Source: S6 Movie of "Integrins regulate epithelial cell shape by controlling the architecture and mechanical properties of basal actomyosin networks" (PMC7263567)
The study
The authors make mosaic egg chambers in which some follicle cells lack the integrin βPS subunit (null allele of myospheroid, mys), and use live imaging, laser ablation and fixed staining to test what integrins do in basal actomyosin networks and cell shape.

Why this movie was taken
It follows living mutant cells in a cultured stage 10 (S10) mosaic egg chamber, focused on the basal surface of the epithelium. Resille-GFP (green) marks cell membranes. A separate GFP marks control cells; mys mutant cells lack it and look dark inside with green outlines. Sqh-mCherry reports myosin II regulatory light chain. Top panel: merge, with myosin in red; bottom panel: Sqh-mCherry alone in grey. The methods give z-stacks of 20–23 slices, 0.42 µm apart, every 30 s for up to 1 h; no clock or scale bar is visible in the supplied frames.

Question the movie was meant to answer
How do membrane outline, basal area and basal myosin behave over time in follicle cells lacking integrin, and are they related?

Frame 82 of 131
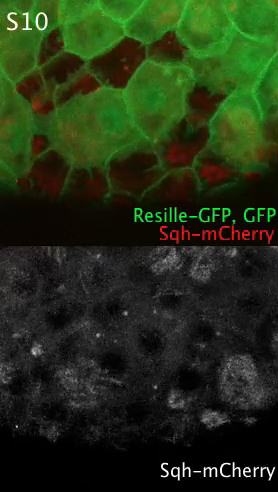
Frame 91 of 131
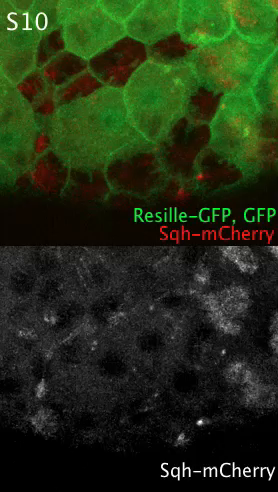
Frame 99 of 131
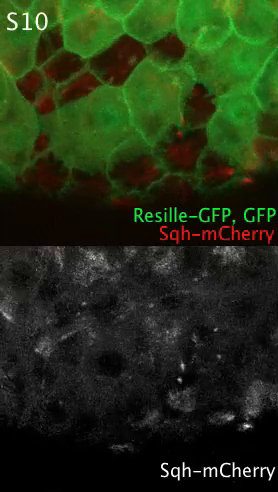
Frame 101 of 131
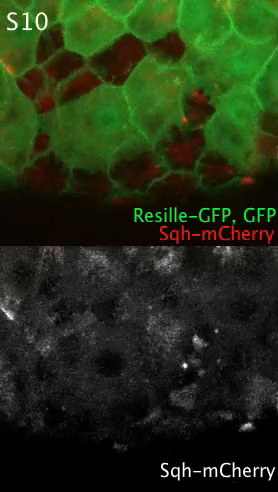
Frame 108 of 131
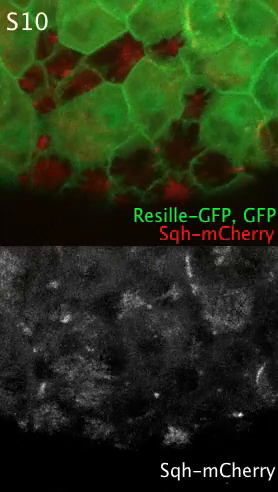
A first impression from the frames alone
Coarse scallops and control fingers remain when mutant myosin is low. Seen: dark mutant profiles acquire notched, finger-like borders, with control cytoplasm between the lobes. These are clear around the contracting isolated mutant (101-108) and remain strong at 126-130, when the profiles are broad and hold little conspicuous myosin. Scalloping is therefore not simply the outline of a contracted clump. Inference: control edges may advance over poorly attached mutant basal surface as discrete protrusions, or a retracting mutant edge may stay pinned at residual attachments, leaving retraction-fibre-like indentations. These predict different movements: fingers should extend inward in the first case, while the bays between fixed points should move outward in the second.

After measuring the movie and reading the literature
Known membrane projections persist when myosin is low
Three of three measured egg-chamber cells lacking integrin still had notched basal outlines on average when their myosin was low, though clearly beyond the control range in only one; the source paper already describes and measures these projections.

The decisive tests are missing: this movie has no actin label, no genotype-specific membrane label and no z-stack, so nobody can say from it which cell owns a finger. What can be tested is whether mutant outlines stay notched when myosin is low.

On average they do, modestly. In the lowest-myosin third of frames 82-130, median roughness in three of three mutant cells (0.076, 0.131, 0.091) exceeds the medians of three integrin-positive cells in S10 Movie (0.049-0.062). Only one of three exceeds every S10 90th percentile, some low-myosin frames are nearly smooth, and the S10 cells are larger in pixels, which favours lower scores. Roughness is higher in the high-myosin third in all three cells, but detrended coupling with myosin is clear in only one of three. The claim of strong scallops at 126-130 fails for the largest rim cell, then unusually smooth (0.086). Notches also exist well before frame 82. Frames 24, 100, 115 and the 114-116 jump are unreliable.

Jagged outlines occur by eye in four of four other mys movies opened; low-myosin persistence was not measured there.

The proposed mechanisms remain open. In the isolated cell, fingers and bays move in the same direction in five of five windows, with small differences of either sign. This supports neither independently advancing control fingers nor fixed attachments, but it is one cell with an imperfect contour. Finger brightness of 51% and 23% of control is partly set by the edge threshold. Control-facing borders are rougher in one cell, equal in one and smoother in one.

The source paper provides the simplest account. It reports actin-rich, myosin-free projections leaving the mutant membrane, with area correlated with myosin, and cites this movie. Fig 2B-D draws notches at a low-myosin time, apparently in this movie's largest rim cell, a match made by eye. In its tabulated cell, projections cover 23-43% of basal area at five of five time points with myosin below 600. S5 Movie shows F-actin spikes. Control spreading over mutants and mechanical pulling are both discussed. Several supplementary figures, including S5 and S6 Figs, remain unopened because no calls were left.

I judge this a published phenomenon. What is left is an emphasis on persistence that the published plot already shows. A genotype-specific membrane label with z-resolved actin would settle ownership.

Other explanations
1. Control edges advance as discrete fingers; about 0.20 as main cause. For: authors report control cells seeming to spread over mutants (n=50, 8 egg chambers; Fig 6F, S9 Movie), S9 mutant profiles shrink, and the largest rim cell is rougher on its control side (1 of 3). In the isolated cell at 101-105 fingers move in 1.0 px more than bays (-2.8 vs -1.8). Against: fingers and bays move in the same direction in 5 of 5 windows (4 independent), so fingers do not advance while bays stay still.

2. Mutant edge pinned at residual attachments; about 0.05. For: finger angles persist in the kymograph, and bays move outward 1.0 px more than fingers at 105-112 (7.4 vs 6.4). Against: fingers are not fixed; 104-113 gives the reverse (7.8 fingers, 7.3 bays), 117-123 gives -3.0 and -4.5, and 124-129 gives 1.8 and 1.8. One cell only; contours at 102-106 miss a detached upper lobe, so this is weak evidence against both rivals.

3. Projection or sectioning of a curved overlap, including blur; about 0.10 as main cause. For: maximal projections, outline jumps at 100 and 114-116, and S10 cell b reaches 0.124 at its 90th percentile. Against: notches follow for tens of frames, and S10 is generally smoother (not size-matched). The refuting test, z-resolved membranes, could not be run.

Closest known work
Nearest: PMC7263567 (source, opened). Same structure and movie; quantifies projection area with myosin and assigns projections to the mutant cell. Left as new: only the explicit emphasis that notches usually remain at low myosin (medians in 3 of 3 cells, clear in 1 of 3), already readable from Fig 2E.

PMC11001887 (opened, passages): wild-type late follicle cells form basal membrane ruffles, measured by circularity, along with pulsatile actomyosin; same tissue, but normal expansion rather than integrin loss.

PMC5399299 (opened, passages): cell-matrix adhesion controls basal myosin oscillation; no scalloped borders in passages read.

PMC6918751 (opened, passages): mys pre-follicle cells constrict basally and delaminate; earlier stage, no scallops in passages read.

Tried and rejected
First segmentation let the isolated track be the largest rim cell before frame 98; replaced by separate windows. Convex-hull deficit was little related to myosin in the rim cells. Sector roughness gave no consistent control-facing excess (1 up, 1 equal, 1 down of 3). The finger-bay test did not discriminate. Finger brightness is partly threshold-determined. Late S9 tracks leaked. The Fig 2 frame match is by eye. Searches found no other report of these mutant borders.

